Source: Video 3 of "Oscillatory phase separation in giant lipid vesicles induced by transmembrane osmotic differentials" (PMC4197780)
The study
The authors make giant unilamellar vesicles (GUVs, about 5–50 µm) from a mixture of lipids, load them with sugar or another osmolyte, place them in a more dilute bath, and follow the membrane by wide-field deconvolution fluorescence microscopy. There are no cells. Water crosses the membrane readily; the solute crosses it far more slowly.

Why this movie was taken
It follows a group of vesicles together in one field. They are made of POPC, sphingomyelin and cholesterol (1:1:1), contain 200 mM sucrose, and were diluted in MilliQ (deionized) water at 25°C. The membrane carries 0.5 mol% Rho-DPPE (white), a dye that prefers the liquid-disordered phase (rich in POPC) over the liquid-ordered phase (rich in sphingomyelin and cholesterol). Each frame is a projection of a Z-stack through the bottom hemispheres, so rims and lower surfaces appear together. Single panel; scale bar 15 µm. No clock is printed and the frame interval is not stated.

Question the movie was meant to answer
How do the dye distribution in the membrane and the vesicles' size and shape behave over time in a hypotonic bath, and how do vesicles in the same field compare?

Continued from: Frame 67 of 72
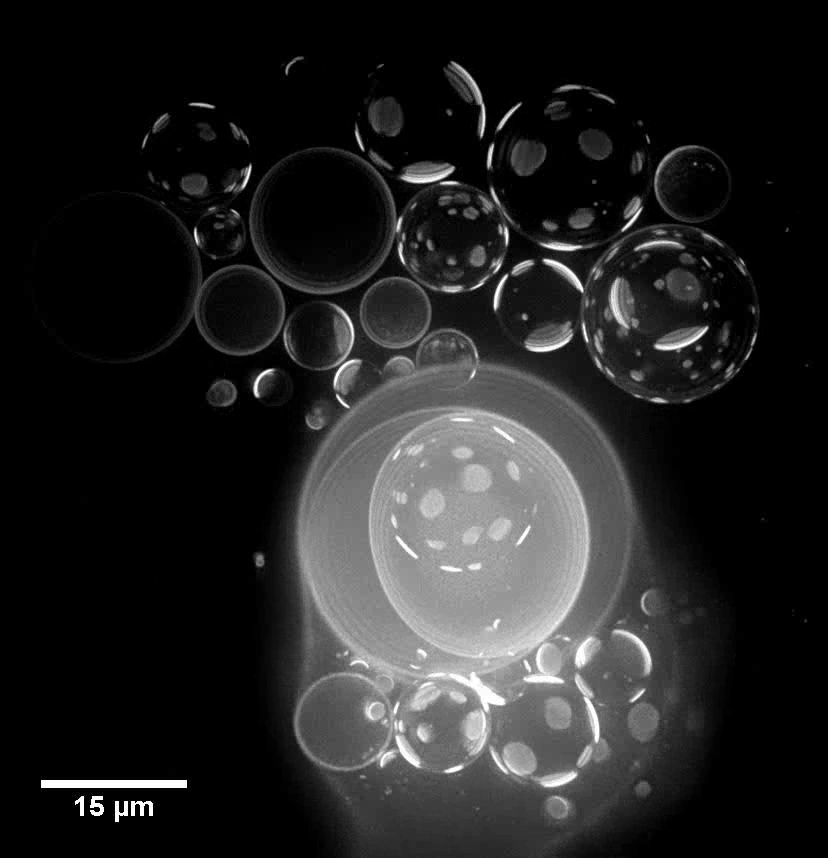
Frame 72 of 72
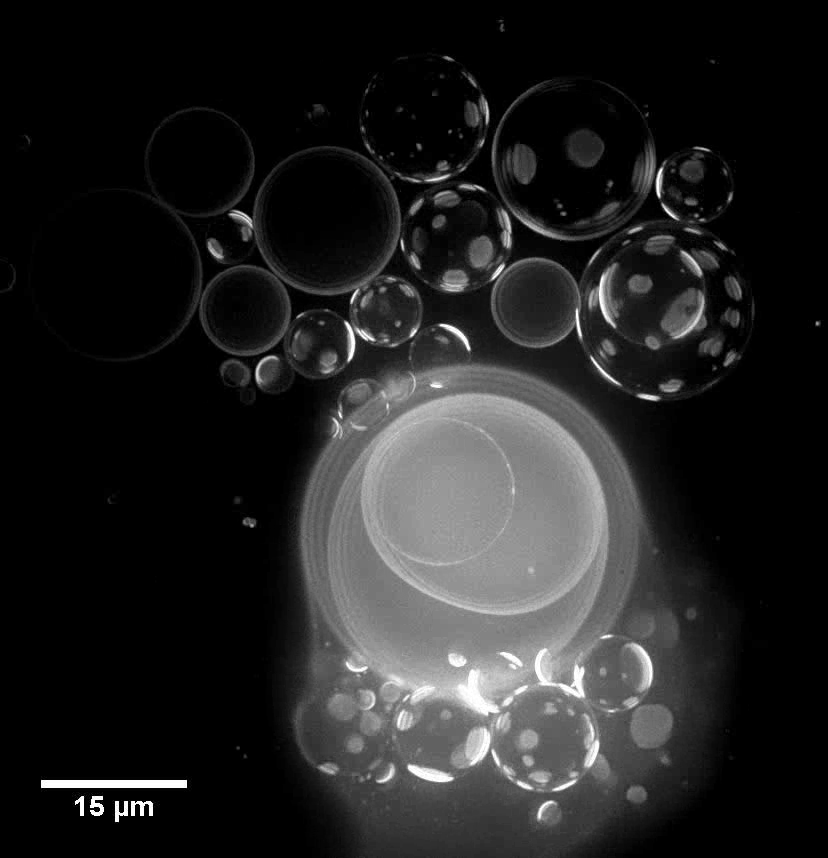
The innermost large vesicle ended another cycle: its POPC-rich discs merged into fewer, larger ones, then gave way between two consecutive stacks to an even membrane, now with one tiny bright spot on the rim. The vesicle around it stayed even but swung its long axis round as its guest shifted, keeping roughly the same proportions; a slack membrane shaped by its contents would do this.

The topmost vesicle cleared and re-speckled, and one low in the host did the same through a diffuse cloud. The upper-left patched vesicle and the one beside the nested pair cleared, while small central and far-right ones coarsened.

Clearing repeatedly passed through even rims above surviving lower discs, now in the upper-right vesicle, whose diameter fell about 1.5% as its rim evened. I read this as partial dissolution, but rapid remixing during a bottom-to-top scan fits better.

The movie thus shows slow, repeated separation and fast remixing on private clocks. In the larger upper vesicles each cycle also carries a 1–2% rise and fall in diameter, the fall coming with the clearing, which fits tension built by water entry and released by leakage. The pores themselves are never seen.

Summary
Each vesicle is a sucrose-filled bilayer that can only respond physically to water entry. The movie shows repeated lipid separation and remixing; with no clock, times are frame numbers, and some steps (for example 44–45 and 48–49) probably skip time. Most membranes start even in frame 1. By frame 10, several had formed fine POPC-rich specks, bright with Rho-DPPE, which merged into fewer, larger discs over several stacks and then vanished within one or two. The cycle restarted on separate schedules: between frames 18 and 27 the nested pair swapped states. The innermost vesicle of the bright host ran cycles at frames 15–17 and 24–27, stayed even to frame 44, then cycled repeatedly until it cleared at frame 71.

Diameter cycles too. The large upper-right vesicle swelled slowly and lost about 1.5–2% at each clearing caught (frames 10, 21, 33, 38, 48, 58, 72), returning each time to about 16.4–16.5 µm. In other work, water entry stretches the membrane and tension promotes separation, until a transient pore releases some solute and water and reseals (PMC10859933). Sucrose lost at each pore leaves a smaller gradient, so swelling can restart until the gradient runs down.

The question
Largely answered. Dye distribution alternates between even and patched, with slow coarsening and abrupt clearing (frames 1–10, 10–18, 27–33 and 58–72). Neighbours differ mainly in stage and timing: frames 42 and 58 hold even, speckled and coarsened vesicles together. Bursts of change coincided with steps that probably span more time, so synchrony is unsupported.

Size follows the same cycle in the larger upper vesicles: 1–2% swelling, part of it while still even, then a drop as the rim clears. They drop at different frames, so focus or magnification is not the cause. Small and deep vesicles are too noisy to tell. Pores are not seen. The upper vesicles stayed round; the one clear shape change, the egg-shaped membrane around the innermost vesicle (frames 65–72), could reflect slackness or crowding.

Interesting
1. One vesicle beside the nested pair nucleated new specks mainly where its last disc had dissolved (frames 55–58). Tension may return before diffusion levels the lipids. Moderately sure, from one vesicle. Test: fast single-plane imaging, comparing spreading times with measured lipid diffusion across vesicle sizes.

2. Enclosed vesicles cycle too, from early on: the inner nested one by frame 5, the innermost by frame 15. If truly enclosed, they need a gradient across their own membrane, which dilution of the host's lumen could supply; that relay is a guess. Test: a concentration-reporting dye in the host lumen, with tension-sensitive dyes in both membranes.

3. The large upper-left vesicle shrank by 1–2% at frames 9, 18 and 25 without a patched stage being caught. It may vent without visible domains, or its domains may be too small or too brief. Low to moderate confidence. Test: faster imaging of one vesicle with a leak-reporting dye inside.

